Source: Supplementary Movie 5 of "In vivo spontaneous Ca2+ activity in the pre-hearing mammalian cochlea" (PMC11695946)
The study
The authors open a small window in the bone over the apical turn of the cochlea in anaesthetised mouse pups, leaving the membranes beneath sealed, and use two-photon imaging to record calcium in inner hair cells, supporting cells and nerve terminals.

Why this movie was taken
To look at supporting cells of the greater epithelial ridge (GER) and the inner hair cell area in the same recording. The mouse is postnatal day 4, GCaMP6f(fl/fl) Pax2-Cre(+/-), with no drug or stimulus. Pax2-Cre drives the calcium sensor GCaMP6f in most inner ear cells, including supporting cells and, to some extent, hair cells; brighter grey means higher calcium. After a title card there is one greyscale panel with a clock in seconds (212 s in the last frame) and a 20 µm scale bar. Playback is 3x speed. Apparent freezes are still images replacing frames spoiled by motion, such as breathing. The frames do not label which side is the GER.

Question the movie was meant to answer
Does calcium change in the GER and in the inner hair cell area, and how do any changes in the two areas relate in place, extent and time?

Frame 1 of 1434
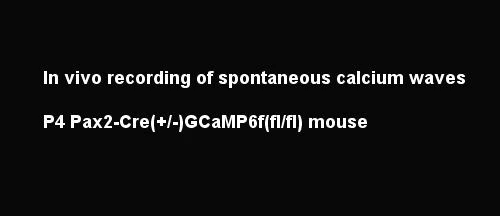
The developing organ of Corti generates its own activity before the ear can hear. At postnatal day 4 the greater epithelial ridge, a temporary field of tall, gap-junction-coupled supporting cells, lies on the medial side of the single row of inner hair cells, which synapse onto spiral ganglion afferents. Work largely in isolated cochleae suggests how these parts interact: supporting cells release ATP through connexin hemichannels, ATP acts on purinergic receptors (mainly P2Y1) of neighbours, and IP3-driven release from internal stores carries a calcium wave from cell to cell. Calcium-gated TMEM16A chloride channels then open, water leaves and potassium rises around nearby inner hair cells, depolarising them together. Their calcium spikes drive glutamate release and bursts of firing that help refine auditory circuits before hearing starts at about P12.

Here GCaMP6f should report calcium in supporting cells and, less completely, in hair cells, so this undisturbed recording can test whether ridge and hair cell area are active together in the living animal. Timing alone will not prove which drives which. The opening frame is only a title card naming spontaneous calcium waves in a P4 pup; it shows no tissue, so the resting state of the epithelium is still unknown.

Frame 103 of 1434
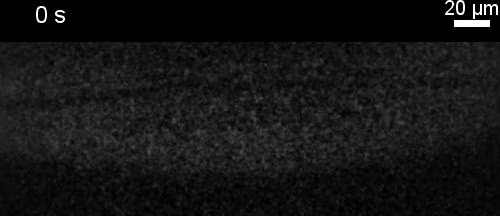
The epithelium appears to be at rest when the recording opens at 0 s: no patch of cells stands out with raised calcium, and GCaMP6f gives only a dim, grainy signal along roughly 280 µm of the cochlear spiral. This fits supporting cells that hold cytosolic calcium low, with pumps clearing it and stores staying closed between bursts of ATP signalling, because GCaMP6f is faint at resting calcium. A single frame cannot rule out small or slow signals beneath the noise.

The baseline is slightly stronger in a broad band running along the epithelium, weaker on one flank, and partly divided by a faint dark stripe toward the other. These differences probably reflect sensor expression, cell packing or tissue depth rather than calcium activity. The stripe might mark a border between the ridge and the hair cell area, but individual inner hair cells cannot be made out, so I would not assign sides yet. This quiet state is the baseline for judging later waves.

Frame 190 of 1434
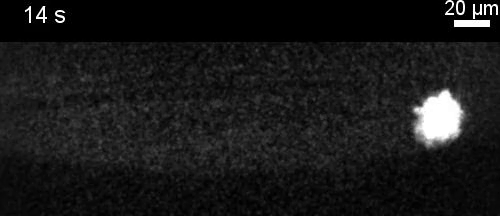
A local cluster of cells leaves rest twice, first beside the hair cells and then, in a larger calcium event, within the ridge. At 8 s a row of cells near the faint stripe brightens close to saturation, with two thin processes ending in swellings on its far side from the broad band. Half a second later one more cell has joined, making the row about 26 µm long, and by 11 s it is back at baseline. The stalked shape suggests inner phalangeal cells between the hair cells, with border cells along their base. No patch in the broad band lights up with them.

About 3 s later a spot only 5–6 µm across appears roughly 10 µm deeper in the broad band, next to one end of that row. Within a second it grows into a saturated patch about 27 by 33 µm that overlaps the row at its edge. The band is therefore probably the GER, with the inner hair cell area at the patch's edge. ATP-driven store release spreading from one or a few starting cells would produce this, though saturation hides individual cells. The quiet gap and the separate starting site mean the first event need not have triggered the second. Elsewhere the epithelium stays at rest.

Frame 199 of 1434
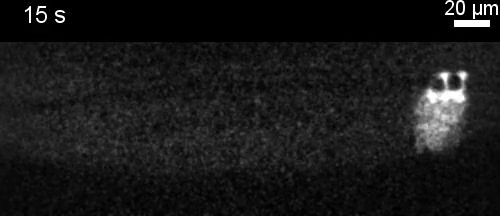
The calcium event passes from the GER into the inner hair cell area, then fades first in the ridge. Just after the GER patch peaks, GCaMP6f rises in a thin process between two dark round profiles, and less than a second later in a second process. The front advances about 10 µm in roughly 0.8 s, close to wave speeds in isolated cochleae. By 15 s the GER cells have dropped from saturation to a mid-level mosaic, while the row beside the profiles and both processes stay bright.

The dark profiles, about 8 µm wide, are probably inner hair cells, with border and inner phalangeal cells wrapping them. This supports the earlier supporting cell reading of the 9 s event and the side assignment. The hair cells' silence may mean low sensor expression rather than low calcium. The order suggests ATP or IP3 reaching these cells from the ridge, with pumps already clearing GER calcium. The event barely spreads along the spiral.

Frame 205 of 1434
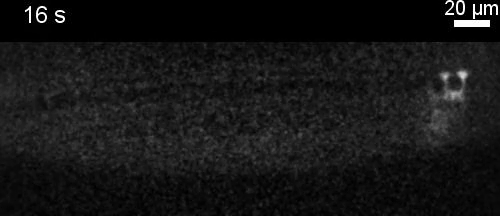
The cells are now ending the calcium event, and they recover roughly in the order they were activated. GER calcium falls from a mid-level mosaic to one faint spot within about 1 s, most of it in the first third of a second, so store release has probably stopped while SERCA and plasma membrane pumps clear the cytosol. The row beside the inner hair cells follows, dimming first along one dark profile, until only a cup around the neighbouring profile remains. The two stalks with their swollen ends hold the strongest signal.

Starting later may explain part of this lag. Lingering ATP or IP3, or slower clearance in these thin processes, could add to it, but stronger sensor expression would also make them look active longer. The enclosed profile stays dark throughout, supporting a supporting cell source for the signal without proving the hair cell silent. The event retracts in place, and no new wave appears elsewhere along the spiral.

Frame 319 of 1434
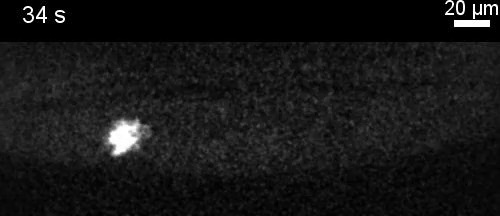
The GER becomes active again three times in quick succession, at sites that do not join up. The first site recovers fully, with both stalks dark by 19 s, yet some of its neighbourhood fires again almost at once. At 19–21 s a ridge patch about 20 µm long, overlapping the flank of the first one, brightens close to saturation and reaches the cells at the hair cell border, but no stalk between the hair cells lights up. These cells can therefore repeat within about 5 s, so any store depletion or receptor desensitisation is brief or only partial.

At 29–31 s a weaker cluster about 14 by 17 µm rises and fades deep in the ridge, about 145 µm along the spiral. From 33 s a third site lights up, about 25 µm from the second, and by 34 s a compact group about 24 by 20 µm saturates GCaMP6f. Its neighbour had already gone dark and the two do not overlap, so a fresh local ATP release is likelier than one continuous wave, although ATP or IP3 left by the earlier event might have primed it.

The 34 s patch lies roughly 10–15 µm short of the stripe. None of the three ridge events has a visible response in the hair cell row, so ridge cells can be strongly active while that row stays quiet.

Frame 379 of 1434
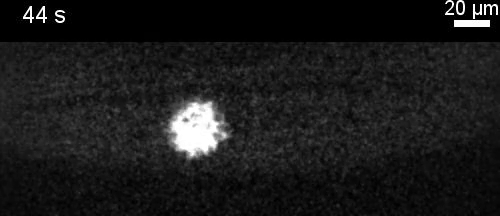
The 34 s calcium event ends inside the GER, and a separate, larger one then starts nearby. The cluster holds its size to about 35 s, a motion freeze hides the next second, and when imaging resumes at 36 s only a faint glow remains, gone by 38 s. The cells have therefore cleared most of their calcium within about 1.5 s, presumably as stores stop releasing and pumps take over. No process or unit in the hair cell row lights up, so this event apparently stayed in the ridge, although the freeze could hide a brief response.

At 38–39 s a very faint glow appears just beyond the ridge's deep edge, possibly a few deeper or out-of-focus cells, and spreads no further. Near 44 s a dim spot rises in previously quiet ridge, roughly 40 µm along the spiral from the 34 s site. Half a second later a roughly round patch about 33 µm across saturates GCaMP6f.

Its growth outward from one small site, without overlapping the last one, favours a new local start, probably ATP release spreading among coupled neighbours. Small dark gaps may be nuclei or unrecruited cells. The patch nearly reaches the stripe, but nothing beyond it responds yet.

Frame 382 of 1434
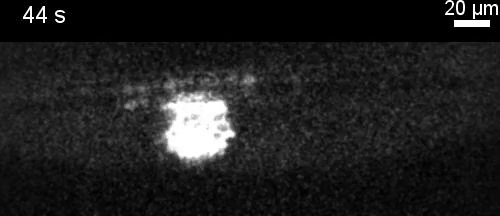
The calcium event now involves the inner hair cell area, in a pattern unlike the slow passage seen in the first event. Within about 0.5 s the GER patch grows from 33 to nearly 40 µm across, filling out toward the stripe and ending in a flat edge there, probably the ridge's border with the inner hair cell area. Over the same interval dim spots and ring-like outlines appear beyond that border along about 75 µm of the spiral, past both ends of the patch.

A wave moving at the first event's speed of roughly 12 µm/s would cover only about 6 µm in this time, so cell-to-cell spread along the row cannot easily explain this reach. Potassium released around the ridge cells could depolarise several hair cells almost together, opening their calcium channels; weak sensor expression would keep them faint. Phalangeal cells answering diffusing ATP remain possible, since the rings could be hair cell cytoplasm or their wrapping.

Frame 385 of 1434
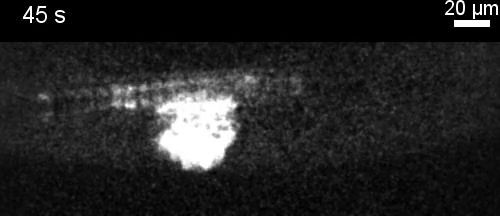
The GER and the inner hair cell area are now spreading calcium in two different ways. In about half a second the ridge patch widens from nearly 40 to about 45 µm and pushes roughly 5 µm deeper into the ridge, at a pace close to that of the first event, as expected for ATP and IP3 signalling between neighbours. Its flat edge at the hair cell border holds.

Beyond that border the active stretch roughly doubles to about 145 µm, its ends advancing 25–45 µm, several times faster than the ridge front. The response is patchy: the farthest spot is separated from the next bright group by dimmer tissue. Paired spots flank a darker row at about 8 µm spacing, close to hair cell spacing, so they could be hair cell cytoplasm around nuclei or phalangeal cells around dark hair cells. The speed favours potassium depolarising many hair cells nearly together, with uneven sensor expression hiding some, but it does not settle which cells glow.

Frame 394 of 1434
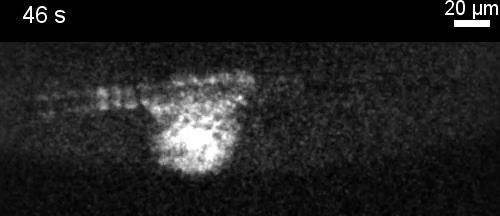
The calcium event passes its peak: the GER almost stops spreading and starts to recover, while the hair cell response shrinks back toward it. The ridge patch widens by only about 6 µm in 1.4 s and hardly deepens. GCaMP6f drops to a mosaic first next to the hair cell border, leaving a saturated core roughly 25 µm across that includes the spot where the event began. The first event faded in the opposite direction, so recovery order is not fixed. Longer IP3 signalling near the starting site could hold the core, though a higher peak would also stay saturated longer.

Along the hair cell row, the response stops lengthening at about 150 µm and briefly sharpens into ring-like units about 8 µm apart. These sit over a row of dark bodies visible at rest, brightening on either side of each dark centre, and thin dark gaps separate them. The stalks of the first event instead lay in the gaps between such bodies. Hair cell cytoplasm around nuclei is therefore the likelier source, although a supporting cell wrapping is not excluded. The row's ends then dim, leaving roughly 90 µm clearly active. Earlier dimming at distance fits potassium falling there first, but opposite the patch supporting cells may also contribute.

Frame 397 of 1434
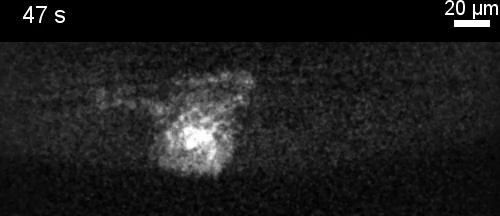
The calcium event is now shutting down in both areas, and the GER recovers from its edges inward. In about half a second the saturated core shrinks from roughly 25 to 15 µm, while the cells around it, now including those deepest in the ridge, fall to a mid-level mosaic without the patch's outline moving. The deep-edge cells joined late yet fade before the core, so cells do not simply stay on for a fixed time. Weaker ATP and IP3 signalling at the wave's edge could explain this, although saturation in the core also delays any visible decline.

The hair cell row dims along its whole active stretch: the ring-like units beyond the patch sink almost to baseline, and faint strands persist mainly opposite it. Potassium falling below the level needed to keep hair cell calcium channels open would fit, with GCaMP6f's own decay blurring the timing. The remaining strands could include supporting cells still responding to ATP.

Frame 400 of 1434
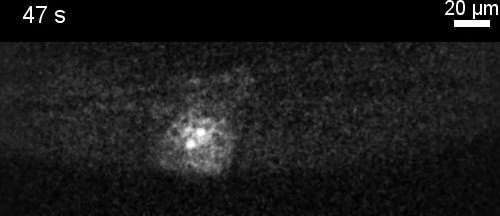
The inner hair cell area has almost finished its response while the GER is still recovering. In about half a second GCaMP6f along the hair cell row falls nearly to baseline, leaving only a few faint spots opposite the patch. The first event ended the other way round, with stalks around the hair cells outlasting the ridge. A row that started after the ridge yet ends sooner fits brief calcium entry into depolarised hair cells better than slow store release in supporting cells, although a weaker signal would also sink into the noise earlier.

In the GER, the saturated core breaks into two spots about 5 µm across and 8–9 µm apart, within a dimming mosaic that keeps its outline. These are probably single cells or parts of cells, so clearance seems to be set cell by cell. The spot nearer the hair cells lies within about 1 µm of where the event's first glow appeared. That cell may therefore have helped start the wave and released most calcium, but the second spot did not brighten first, so holding more IP3, pumping more slowly or expressing more sensor remain possible too.

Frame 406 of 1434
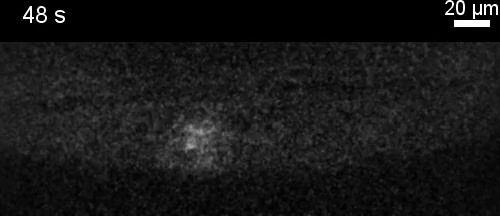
The GER is now following the hair cell area back toward rest, so this event ends in the ridge and not, like the first, around the hair cells. Over about 1 s the row beside the patch sinks into the baseline, while ridge cells keep a faint, shrinking glow about 30 µm across. Most of the drop comes in the first third of a second, with a slower tail after it. That is the shape expected once store release has stopped and SERCA and plasma membrane pumps clear calcium fastest while it is high, though GCaMP6f's own unbinding limits how fast a fall it can report.

Both bright spots leave saturation together. The one nearer the hair cell border merges into the mosaic, while the deeper one stays slightly brighter. Their quick fall weakens my suggestion of much slower pumping, making a higher calcium peak or more sensor likelier. No new event starts along the spiral.

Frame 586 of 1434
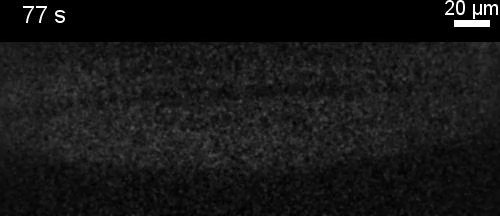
The epithelium has returned to rest, and both the GER and the inner hair cell area appear quiet. The ridge's last glow is gone by 53 s. Up to 77 s GCaMP6f stays at its dim, grainy baseline on both sides of the dark stripe, with no patch or row standing out from the noise. The ridge cells have therefore cleared the calcium load fully, and the former patch now matches its neighbours.

This is the longest pause so far. Ridge events had begun at about 13, 19, 29, 33 and 44 s, 4–10 s apart, and now nothing follows for more than 20 s. Such irregular timing fits chance local ATP release better than a fixed pacemaker. Store refilling or receptor desensitisation may quieten recently active cells, but cells near the first site fired again within about 5 s, and ridge that has never fired is silent too, which suggests that a trigger is missing. The hair cell row shows no visible activity while the ridge rests, which is consistent with a link but does not prove dependence, because weak signals would be lost in noise.

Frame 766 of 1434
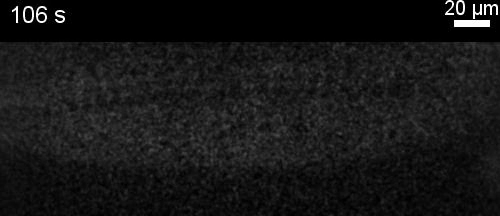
The GER and the inner hair cell area both stay at rest from 77 to 106 s. GCaMP6f remains at its grainy baseline, with no patch, row or single cell rising above the flicker. The dark stripe varies in clarity without any change in signal beside it, probably from small shifts in tissue depth.

The quiet spell has now lasted more than 50 s, against starts only 4–10 s apart in the earlier cluster of ridge events. Store refilling or receptor recovery in the few sites that fired becomes a weaker explanation as the silence lengthens, so rare ATP release remains the better guess. Anaesthesia might also set the rate: in slightly older pups, supporting cell waves were less frequent under 2.5% isoflurane than under ketamine and xylazine (PMC7618385). In isolated cochleae, young inner hair cells can fire single calcium spikes or short bursts without a supporting cell wave (PMC6077211). None is visible here, but such spikes could be lost in the noise with weak sensor expression.

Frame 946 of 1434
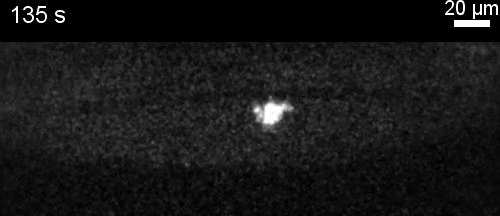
The GER breaks a silence of about 80 s with a calcium event that begins in what looks like a single cell at the edge of the inner hair cell area. At 131 s a spot only about 6 µm across lights up beside the dark stripe, and for about 2 s it stays this small. It then brightens, grows to about 12 µm by 134 s and to a saturated patch about 22 µm long and 15 µm deep by 135 s. The slow start followed by rapid growth suggests a threshold: one cell may signal alone until enough ATP or IP3 has built up to open stores in its coupled neighbours. A motion freeze covers part of the wait.

The patch is widest along the dark stripe and narrows into the ridge, so border cells next to the hair cells probably take part, and a small side spot suggests that neighbours are recruited unevenly. The hair cell row beyond the border shows no clear response. The similarly small 34 s event also stayed in the ridge, whereas the row lit up as the 44 s patch neared 40 µm. Potassium release may therefore need many active ridge cells to depolarise hair cells, but this event could still be growing.

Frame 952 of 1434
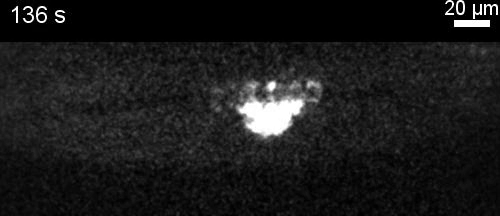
The GER event recruits the inner hair cell area within about a second, while its own spread slows. The ridge patch lengthens from 22 to about 32 µm in the first 0.3 s, then only to about 37 µm, and its depth levels off near 20 µm, perhaps because ATP and IP3 weaken with distance.

The row's first signals are a thin process opposite the patch and faint paired spots just past one end. Within another half second about 60 µm of the row is active, 10–14 µm past each end of the patch. The response starting at separate places favours a shared extracellular signal, potassium or ATP, over spread along the row. Two cell types may be answering: a bright swelling near that process, between dark profiles, resembles a phalangeal cell, whereas a ring 8–9 µm wide could be hair cell cytoplasm or its wrapping.

The row responds by the time the patch reaches 32 µm, so my threshold near 40 µm is too simple; closeness to the hair cells probably matters too.

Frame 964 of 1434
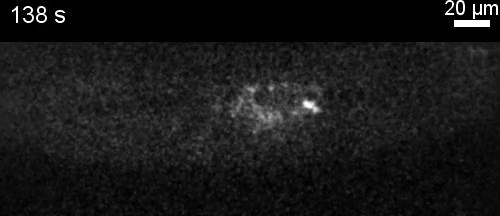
The calcium event is ending in both areas, except for one late-recruited cell or pair of cells at the ridge border. About 1 s of tissue activity is hidden by a motion freeze. When imaging resumes, most GER cells have left saturation for a mosaic, although the patch has lengthened to nearly 50 µm without going deeper. The hair cell row meanwhile reaches about 90 µm, through faint paired spots past both ends, so its response spread while ridge calcium was probably already falling. This fits lingering extracellular potassium or ATP.

Within another 0.6 s the distant spots vanish and the mosaic nearly fades. One spot about 9 µm long stays bright beside the ring-like profile, just outside the earlier patch. Late recruitment probably explains its persistence, as local IP3 signalling started later, though more sensor would prolong it too.

Nearer the patch, swellings 8–10 µm apart flank a dark profile, resembling phalangeal cells around an inner hair cell. This strengthens a supporting cell contribution there; the distant spots remain ambiguous.

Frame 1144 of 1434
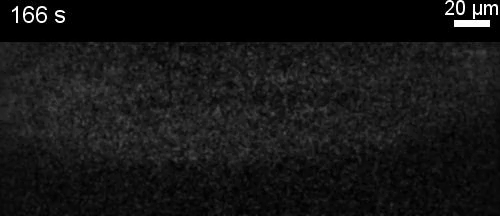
Both areas return to rest, and the only later activity is in two slender profiles, one after the other. By 139 s the late-recruited spot, the GER mosaic and the swellings around the hair cells have all sunk into baseline, so the spot outlasted the patch by about a second. Its cell, like the others, therefore cleared its calcium.

At 144 s a faint stalk about 11 µm long glows for around half a second. At 157 s a second, brighter one with a forked end lights up about 10 µm from it along the row, and stays on for 2–3 s. The two lie in adjacent gaps between the dark bodies of the hair cell row, at the places where the two stalks appeared after the 14 s ridge event, so they are probably the same two inner phalangeal cells. Neither is accompanied by a ridge patch or by active neighbours.

These supporting cells can therefore raise calcium alone, without a visible ridge wave, perhaps from ATP released close to them. Their calcium stays in one cell at a time, so too little ATP or IP3 probably reached the neighbours to start a wave. Not every local calcium rise visibly recruits the ridge or row.

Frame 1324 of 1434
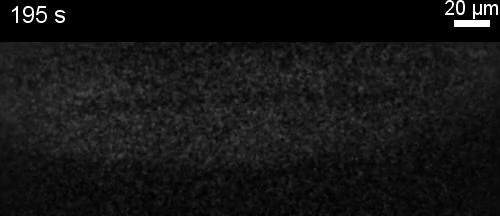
The GER is active three times in this interval, and in two of these events a supporting cell process in the hair cell row joins in. From 171 to 176 s a weak signal about 10 µm across flickers at the ridge's deep edge, away from the hair cells, and spreads to almost no neighbours.

At 181 s a waisted profile about 10 µm long brightens within the ridge. A motion freeze hides the next second; by 182 s a saturated patch about 26 by 19 µm reaches the hair cell border. Half a second later a stalk with a swollen head is bright between dark bodies of the row, just past one end of the patch. The ridge fades first, leaving the stalk and two border cells about 24 µm apart, and all are dark by 186 s. A faint column in the row far along the spiral at 182 s probably started independently.

From 190 s a dimmer patch about 20 µm long rises beside the previous site, and within about a second two swellings appear in the row, one joined to the border by a stalk. A freeze hides most of the decay; all is dark by 195 s. These local responses resemble the 14 s event more than the long activation at 44 s, and their shape points to inner phalangeal cells reached by ATP or IP3 rather than to many depolarised hair cells.

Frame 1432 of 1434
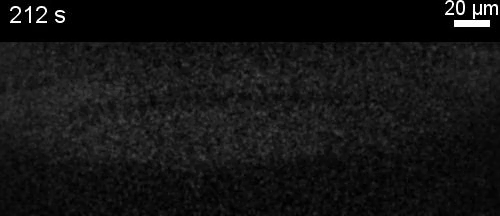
The GER and the inner hair cell area end the recording at rest, with GCaMP6f at its grainy baseline from 195 to 212 s and no patch, row or single cell rising above the flicker. Only a short event within a motion freeze could be missed. The cells that fired earlier now match their neighbours, so pumps have restored low calcium throughout.

Across the recording, eight clear events arose in the ridge or at its border, peaking near 14, 20, 30, 34, 44, 135, 182 and 191 s. Five were followed within about a second by signals in the adjoining hair cell row, while those at 20, 30 and 34 s stayed in the ridge. Only at 44 and 135 s did the row's response run well beyond the ridge patch; at 14, 182 and 191 s it was limited to one or two stalked processes. Without a ridge event the row showed only local signals, at 8–10, 144 and 157 s. This order fits ridge cells driving the row through ATP and potassium, but proving that would need a block of either signal. The stalks between hair cells show that supporting cells supply part of the row's glow.

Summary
Before hearing starts, supporting cells of the GER generate local calcium events that can engage the neighbouring inner hair cell area. Work mainly in isolated cochleae suggests that ATP and IP3 spread calcium between these cells, while chloride efflux raises potassium and depolarises hair cells. GCaMP6f reports only the calcium.

After a signal confined to cells around the hair cells at 8–10 s, GER patches fired near 14, 20, 30 and 34 s; only the first was followed by activity in the row, in stalked processes between hair cells. The largest, at 44 to about 50 s, grew to about 50 µm, while the hair cell row became active over about 150 µm. After about 80 s without visible activity, a single spot at the hair cell border glowed from 131 s, spread into a patch at 135 s and recruited about 90 µm of the row. Two lone stalks (144, 157 s), a weak signal at the ridge's deep edge (171–176 s) and two smaller patches with stalks (182, 191 s) followed, and the tissue was at rest by 195 s. Every event ended locally; none swept the whole field.

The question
The movie answers this partly. Calcium clearly rises in both areas. In five of eight clear ridge events the GER led and the adjoining hair cell area followed within about a second (frames 190–199, 379–382, 946–952, 1234–1246, 1297–1303), though a motion freeze blurs the order at 182 s. The response was local at 14, 182 and 191 s, but outran the ridge patch along the spiral at 44 and 135 s (frames 385–394, 952–964). The 20, 30 and 34 s events showed no hair cell area response (frames 223–331), so coupling is not obligatory. No extended row activity appeared without a ridge event; single stalks and one short row did. This agrees with isolated cochleae, where larger supporting cell waves activate more hair cells and bursts are rare without a wave (PMC6077211). Sides were inferred, motion freezes could hide brief responses, and the order does not prove that the GER drives the row or that hair cells themselves glow.

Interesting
First, at 44–46 s the row's ends advanced 25–45 µm in half a second, several times faster than the ridge front. Shared potassium depolarisation could explain this. I am moderately confident of the speed difference, less of the cause. Hair-cell-specific GCaMP with TMEM16A deletion would test it.

Second, the row responded in two forms. At 14, 182 and 191 s bright stalks lay in the gaps between dark row bodies, and at 14 and 182 s they outlasted the ridge; at 44 s ring-like units sat over the bodies and faded first. Inner phalangeal cells probably dominate the first form and hair cells the second. The difference in place is clear, the cell identity less so. Separate sensors in each cell type would show which cells respond.

Third, neither patch size nor distance alone predicted coupling. A patch about 20 µm long that reached the border cells at 20 s left the row quiet, whereas a dimmer one of similar size at 191 s was followed by stalks. The amount of ATP or potassium released, or the readiness of the phalangeal cells, may decide. These are few events. Focal ATP uncaging at set doses and distances would test this.

